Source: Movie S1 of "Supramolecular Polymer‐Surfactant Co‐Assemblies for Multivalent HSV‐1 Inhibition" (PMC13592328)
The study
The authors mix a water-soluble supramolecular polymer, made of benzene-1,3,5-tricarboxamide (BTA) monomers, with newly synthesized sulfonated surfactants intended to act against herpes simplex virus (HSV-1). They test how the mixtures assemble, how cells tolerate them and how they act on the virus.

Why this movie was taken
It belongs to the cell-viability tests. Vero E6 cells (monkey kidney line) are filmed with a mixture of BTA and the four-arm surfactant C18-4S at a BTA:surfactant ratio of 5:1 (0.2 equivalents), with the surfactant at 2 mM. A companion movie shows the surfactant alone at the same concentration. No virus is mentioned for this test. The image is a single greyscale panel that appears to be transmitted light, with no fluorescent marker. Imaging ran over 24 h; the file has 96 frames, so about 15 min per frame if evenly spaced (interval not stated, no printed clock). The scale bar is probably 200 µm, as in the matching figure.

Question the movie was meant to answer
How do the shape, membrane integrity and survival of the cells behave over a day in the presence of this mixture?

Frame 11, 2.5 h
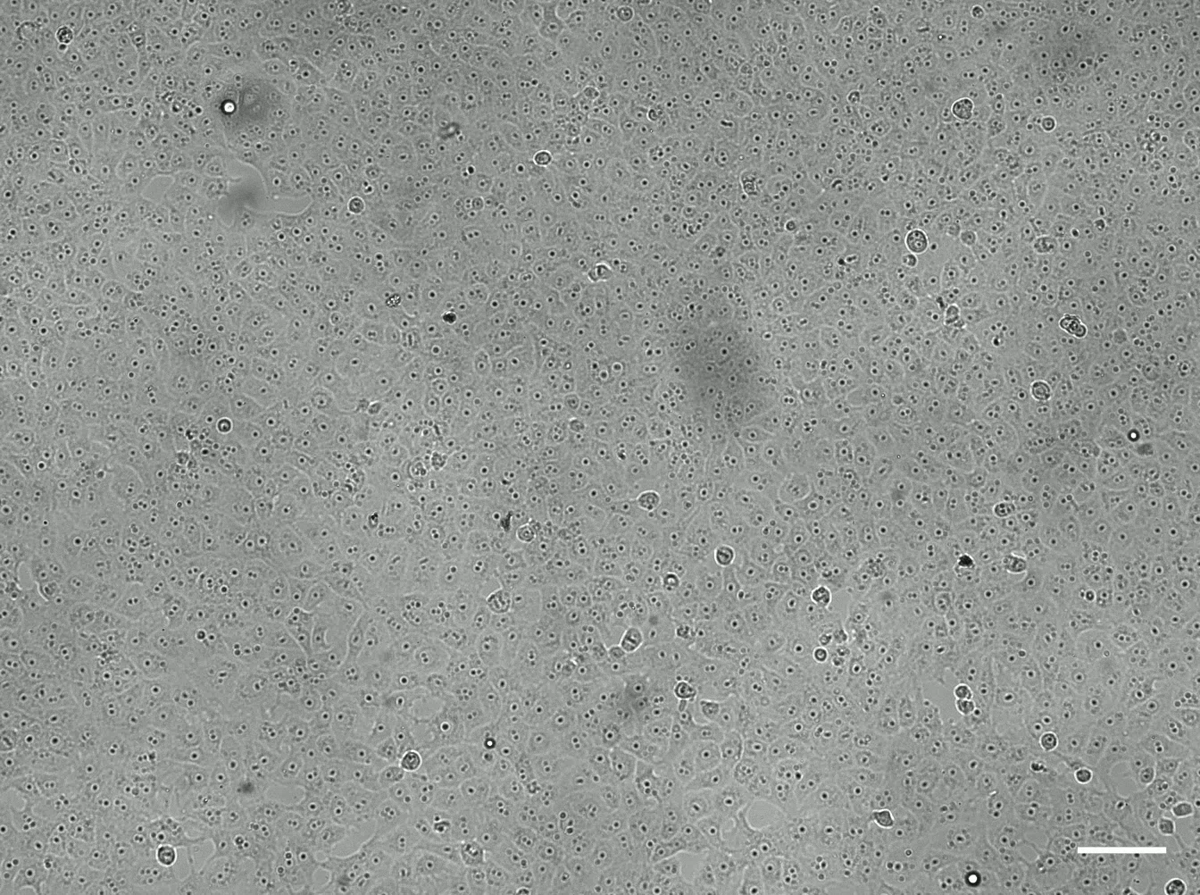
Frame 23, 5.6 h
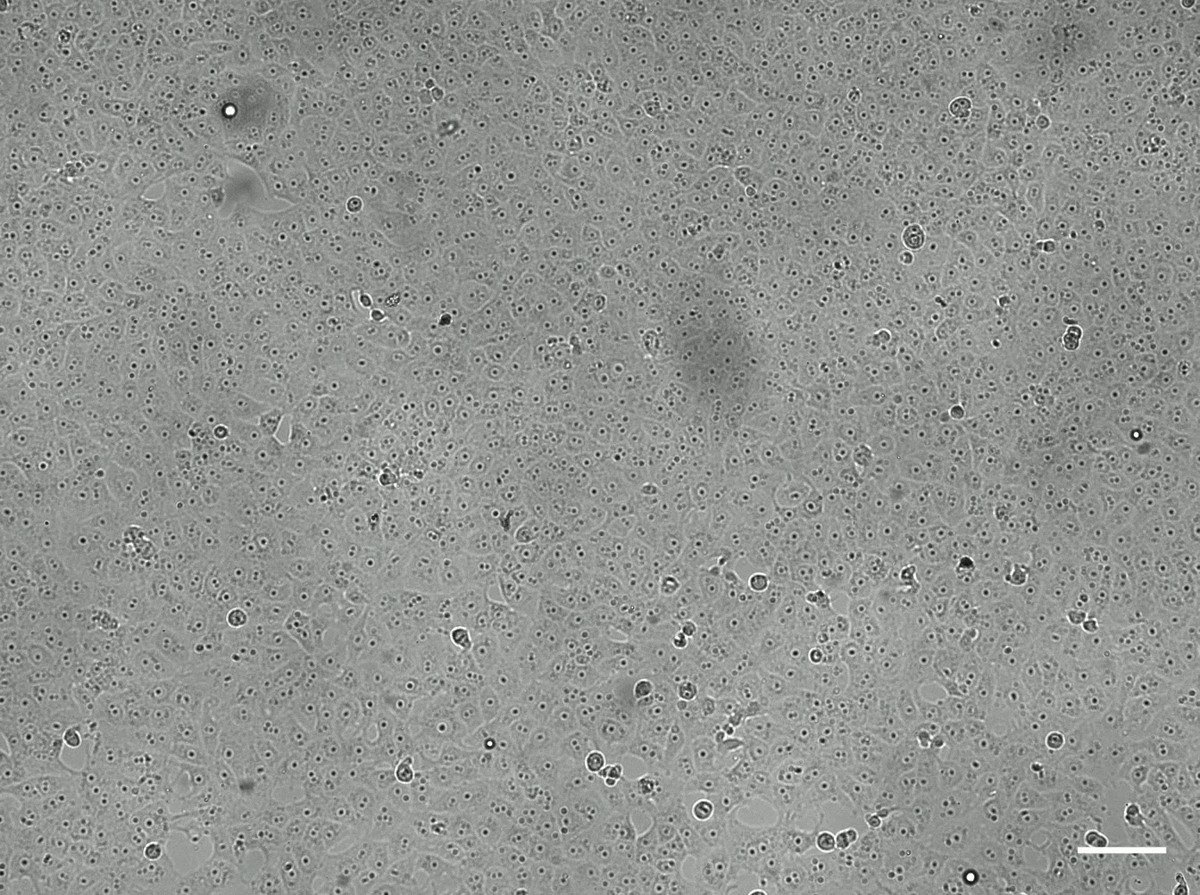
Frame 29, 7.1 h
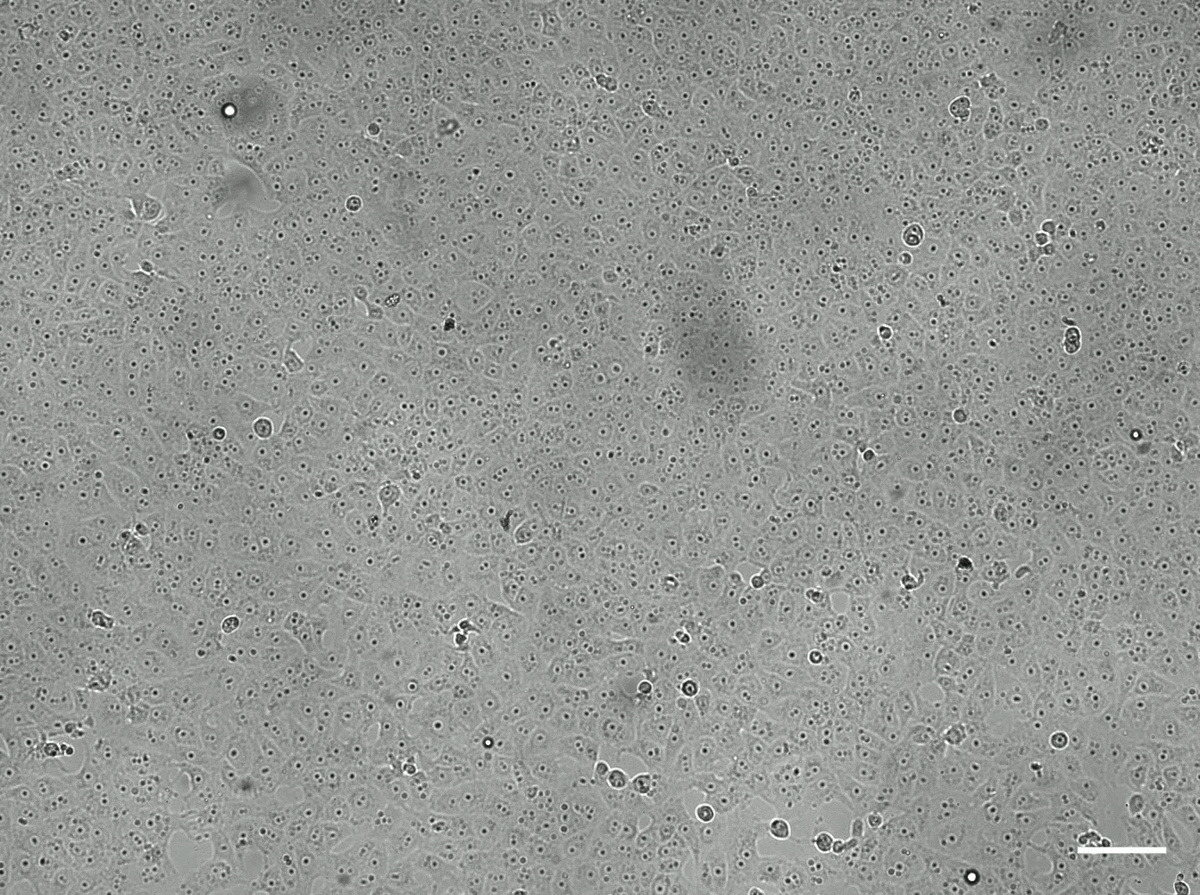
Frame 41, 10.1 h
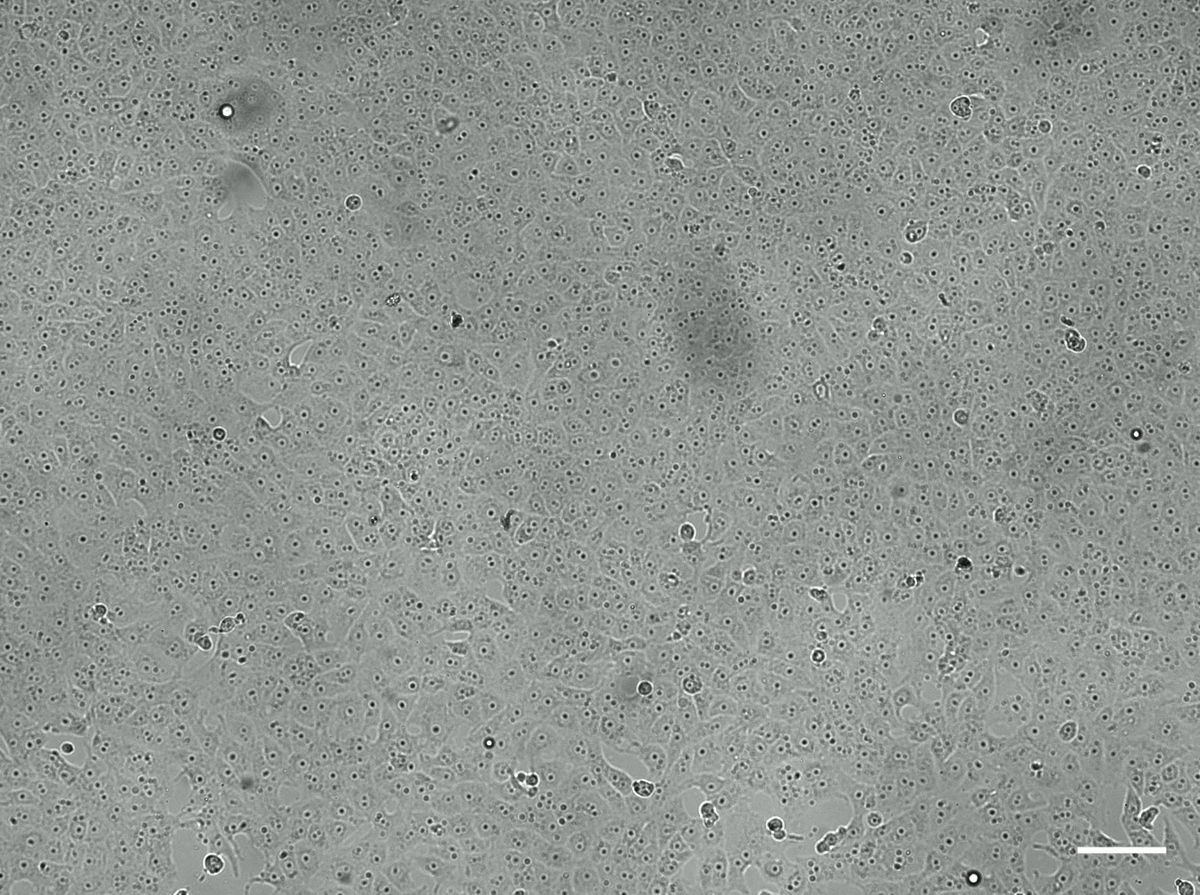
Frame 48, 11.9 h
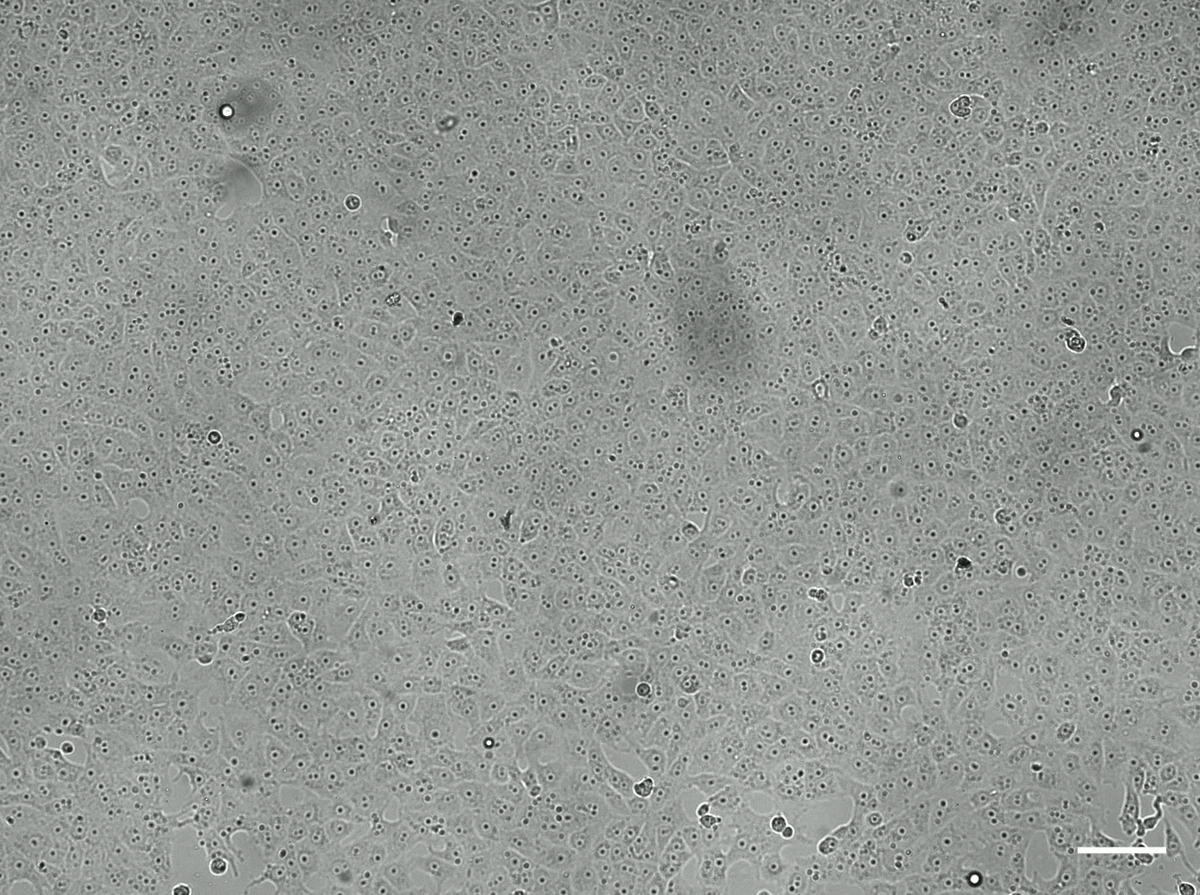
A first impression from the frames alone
Cell rounding changes from plate-bearing mitoses in the first hours to rounding with no plate and no division after about 13 h. Early round cells often show a dark chromosome bar, and some divide and respread. From about 13 h, most cells that can be followed round up with granular interiors, show no bar and stay undivided for hours, for example from 18.4 to 24.0 h. The background only asks whether cells survive, so a sheet that stays attached while its divisions stop completing would be a sublethal effect that a viability score misses. Possible causes, all inferred: slow membrane or cortex effects, gradual release of surfactant from BTA fibres, nutrient depletion or light damage.

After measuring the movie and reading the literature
Late cell rounding is mostly not failed division
In one filmed field of monkey kidney cells in a polymer–surfactant mixture, most scored round cells of the first third were dividing, some slowly or fatally, while most scored later ones rounded and stayed round without visible chromosomes, although a few divisions still completed.

The controls that the claim needs do not exist here: no untreated or BTA-only movie, and no chromosome marker. What follows describes one field; cause is untested.

The type of rounding changes. In 72 shuffled strips, labelled by one scorer before onsets were printed, 23 of 29 scorable early events were plate-type, all starting at frames 8-28, against 0 of 11 late ones. Nine of those 11 were plateless and persistent and two unclear; two plateless cells were also scored early. At least three plate strips repeat a cell, so about 20 distinct cells stand behind the 23. Few events were sampled at frames 33-51, so the switch cannot be timed closely.

The claim that division ends after about 13 h, frame 53, came out against the first reader. A wider, unblinded sheet contains at least three later probable divisions, near frames 61, 66 and 75-82, the last with a visible bar. Divisions near frames 44, 46 and 51 precede that limit and do not test it.

Failing divisions are seen instead early. Of the 23 plate-type strips, four went to blebbing or fragments and two did not divide in view; 12 were scored as dividing, including repeats. Some cells held a plate for about 7-10 frames, others for 3-4, and one passed from plate to daughters over frames 2-4. Whether untreated cells do the same is unknown.

None of nine late round cells followed for 11-44 frames divided; seven were still round at the end. They began flat, and some kept a nucleolus-like dot, so I infer interphase rounding, not failed mitosis, at about 65%. In the surfactant-alone movie, cells also round without plates before the sheet is lost. The match is loose: some strips were too crowded to read, one looked like a division, and late cells in the mixture mostly stay in the sheet. Free surfactant, which the authors do not exclude, is only one candidate, beside crowding from 90% confluence, handling and light.

Two automatic measures did not show the shift: the bar filter and the ring count, both contaminated by nucleoli, debris or focus. The Methods give 10 min per frame, so the movie may span 16 h.

The passages read of the paper and supplement report viability, not division; the Figure 5 images could not be opened. The nearest opened paper shows light-prolonged mitosis in human cells. What is left is a modest description that asks for control wells.

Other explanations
Failed or plateless-arrested mitosis (first reader): none of nine late cells divided, which fits; at least three completed late divisions, and nucleolus-like dots in some cells, speak against. About 15%; a DNA marker is needed.
Crowding or used medium lowers division, with sporadic rounding or death: cells began at about 90% confluence. It does not by itself explain slow or fatal early mitoses. About 45% for the fall in division; untested.
Handling, settling or light stress slows early mitoses: 20 µl of medium was replaced; light prolongs mitosis under blue excitation, but this is brightfield. About 30% for early slowing; untested.
Viscous BTA gel: the authors found methylcellulose not toxic, but division was not scored. About 10%.
Focus or detection artefact for the whole shift: about 10%; interiors are resolved in both parts, but flat plates are under-sampled.

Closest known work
Nearest opened: PMC10620154 (passages), light prolongs mitosis in human cells. Same: slowed mitosis during live imaging. Different: fluorescence excitation, no surfactant, no later plateless rounding in the passages read.
PMC13592328 (source, passages): same movie, viability only.
PMC9773333 (passages): amphiphilic BTA analogues toxic by MTT; no division imaging in the passages.
Not opened, abstracts only: PMC2009934 and PMC2010025 (drug-induced metaphase delay and inactivation), PMC11821534 (long mitosis leads to G1 arrest), PMC13024819 (viability tests miss sublethal injury).
Left as new: only the description of this field, a shift from plate-bearing to plateless rounding in a mixture reported as non-toxic; its cause is not established.

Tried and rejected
Bar detector: no decline over time, because nucleoli and debris trigger it. Ring counts: no late fall, mixed with debris and focus. Surfactant-alone event sheet: mostly borders, so no plate frequency. Gap area by smoothness: mixture 0.19% at frame 1 (different focus), 0.01% at frame 9, 0.51% at frame 89; surfactant alone 22.6%; visibly too low for both, used only for direction. First joint detection script returned nothing. Seven searches found no division scoring with this mixture.

